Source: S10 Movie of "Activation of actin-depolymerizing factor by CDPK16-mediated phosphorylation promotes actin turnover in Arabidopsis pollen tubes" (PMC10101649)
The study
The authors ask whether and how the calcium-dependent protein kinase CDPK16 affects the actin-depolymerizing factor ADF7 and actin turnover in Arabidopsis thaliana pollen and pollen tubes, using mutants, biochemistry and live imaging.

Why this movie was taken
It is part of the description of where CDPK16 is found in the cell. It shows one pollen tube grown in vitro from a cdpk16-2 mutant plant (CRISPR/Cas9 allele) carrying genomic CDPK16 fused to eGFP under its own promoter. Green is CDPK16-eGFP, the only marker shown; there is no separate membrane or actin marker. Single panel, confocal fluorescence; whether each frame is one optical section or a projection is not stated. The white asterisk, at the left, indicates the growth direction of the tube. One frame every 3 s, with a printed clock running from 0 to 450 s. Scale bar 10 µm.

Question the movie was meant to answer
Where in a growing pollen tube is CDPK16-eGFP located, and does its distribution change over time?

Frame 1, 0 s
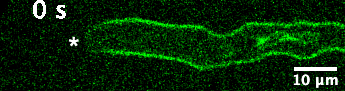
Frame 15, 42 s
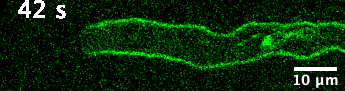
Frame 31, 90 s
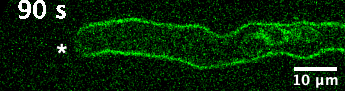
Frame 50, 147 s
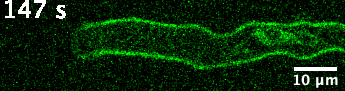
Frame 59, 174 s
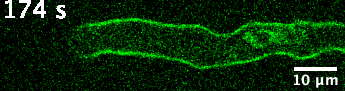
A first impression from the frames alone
The CDPK16-rich flank zone travels with the tip and the membrane it leaves behind loses kinase. Seen: the brightest flank stays about 10 µm behind the apex as the tip advances about 12.5 µm, while shank bends stay fixed. My notes estimate that a stretch starting about 12 µm behind the tip and ending about 24 µm behind lost roughly 40% of its signal, against 10% or less in the distant shank. Inference: at a fixed place on the wall, CDPK16 first rises and then falls, so it is not merely deposited and retained. Local release, endocytosis or a travelling lipid cue such as PtdIns(4,5)P2 could produce this. It would give membrane a limited period of high kinase after it leaves the tip. Local focus or a change in membrane tilt is not excluded.

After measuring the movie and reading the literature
Kinase-rich membrane zone travels with pollen tube tip
In the one growing pollen tube filmed, the membrane brightest in the kinase CDPK16 stays about 8 to 11 µm behind the advancing tip, and the stretches of wall it leaves behind lose about a quarter of their kinase signal, apparently more while the tip grows than while it pauses.

A pollen tube grows only at its tip, so membrane laid down there becomes flank and then shank. If CDPK16 were deposited and simply retained, each piece of flank would keep its brightness. In this tube it does not.

What cannot be settled comes first. The movie shows one tube, one label and no z-stack. The needed tests, FM4-64 over time, FRAP, growth arrest and more tubes, cannot be run here. Cause and mechanism are therefore untested.

I traced both walls and integrated eGFP across them. In the tip's frame the peak lies 8 to 11 µm back in 10 of 12 flank-blocks; in the other two the nucleus interferes. In the frame of the fixed wall, a stretch passing from 10 to 22 µm behind the tip falls to 0.64 (upper) and 0.67 (lower), and the shank to about 0.9. All 16 small pieces between x120 and x200 lose signal relative to shank, 10 of them by a fifth or more. The net loss is 21 to 30% nearest the tip, less than the first reader's 40%.

The wall does not broaden and the diameter is steady, which argues against focus. But the cytosol in the same stretch falls by about a quarter and follows tip advance similarly, and one of ten shank pieces dims as much as the zone. A focus change remains possible.

The tube also pauses. The marked stretch dims in 3 of 3 fast phases and in 0 of 2 slow ones, also after dividing by the shank. Tip advance fits better than linear, saturating or cubic time. Against this, single pieces are noisy (7 of 12 fast slopes beyond 2 SE), and a shift test gives 0.086. Growth dependence is a hint, not a result.

In S9 the one germinating grain falls to 0.87 while three neighbours do not change. In Fig 6C, another tube, kinase exceeds membrane dye in the subapex and not farther back, by eye.

The paper says the strongest signal is subapical and redraws that zone at the moving tip; it does not state the loss behind it in what I read. PIP5K11 and NtPLC3 in tobacco keep a constant distance from the tip, and lateral membrane retrieval is the classical model. This is a new member of a known class. What is left as new is the measured loss for CDPK16 and the hint that it stalls with growth.

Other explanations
1) Focus or tilt change along the tube, 15%: cytosol in the stretch falls by about a quarter and follows tip advance with the same coefficient, though its interval touches zero; it also dims in the second pause (-0.262+-0.110) when the wall does not. Against: no broadening, steady diameter, both flanks alike. Cytosolic haze may also be out-of-focus membrane losing kinase.
2) Bleaching, 5%: shank falls 9-10%; the zone near the tip is as bright at the end on the lower flank (99 first, 102 last), a little lower on the upper (97 to about 90).
3) Decay with age of the membrane: disfavoured, not excluded. Two pauses in one tube are few; linear, saturating and cubic time fits are worse than advance, but the shift test is not significant.
4) Spread along the membrane or dilution into new membrane without release: untested; uniform dilution is disfavoured by the steadier shank.
5) Display scaling, under 5%: clipping exaggerates and saturation reduces the loss; shank shares the scaling.

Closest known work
Nearest: PMC7238183 (opened): PIP5K11 and NtPLC3 in tobacco pollen tubes stay at a roughly constant distance from the growing tip in 10-min kymographs; the PtdIns(4,5)P2 zone spans 2-3 to about 25 µm. Same: a travelling subapical membrane zone. Left as new: CDPK16 as member, a number for the loss at fixed wall places, and a hint that it stalls with growth.
PMC6030205 (opened): Arabidopsis REN4, lateral and collar membrane, removed from the apex by clathrin endocytosis in step with growth phases; FRAP shows lateral movement. Differs: apical removal of another protein.
PMC5293803 (opened), review: classical model of backward transport of membrane material to lateral endocytosis; 50% of coated pits at 6-15 µm behind the apex in tobacco. Gives an expected route, not CDPK16 data.
PMC8838988 (opened): model of ROP carried backward and extracted in the shank; PiCDPK1 on the membrane.
PMC6258422 (opened): formin membrane patterns, no travelling loss in the passages read.
PMC4844360, PMC5973587: not opened, search openings only.

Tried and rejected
Scripts failed in checks, redone. Upper trace jumped to the nucleus near frames 112-136 and was interpolated. Cytosol from about x180 back unusable, the nucleus enters it. FM4-64 ratio could not be measured, figures are not on the sandbox disk. Lifeact and in vitro movies not opened: no CDPK16 or membrane marker. Circular-shift test not significant, 0.086; the 0-of-5000 simulation in a check tests only against a linear time decay and is not taken as proof.

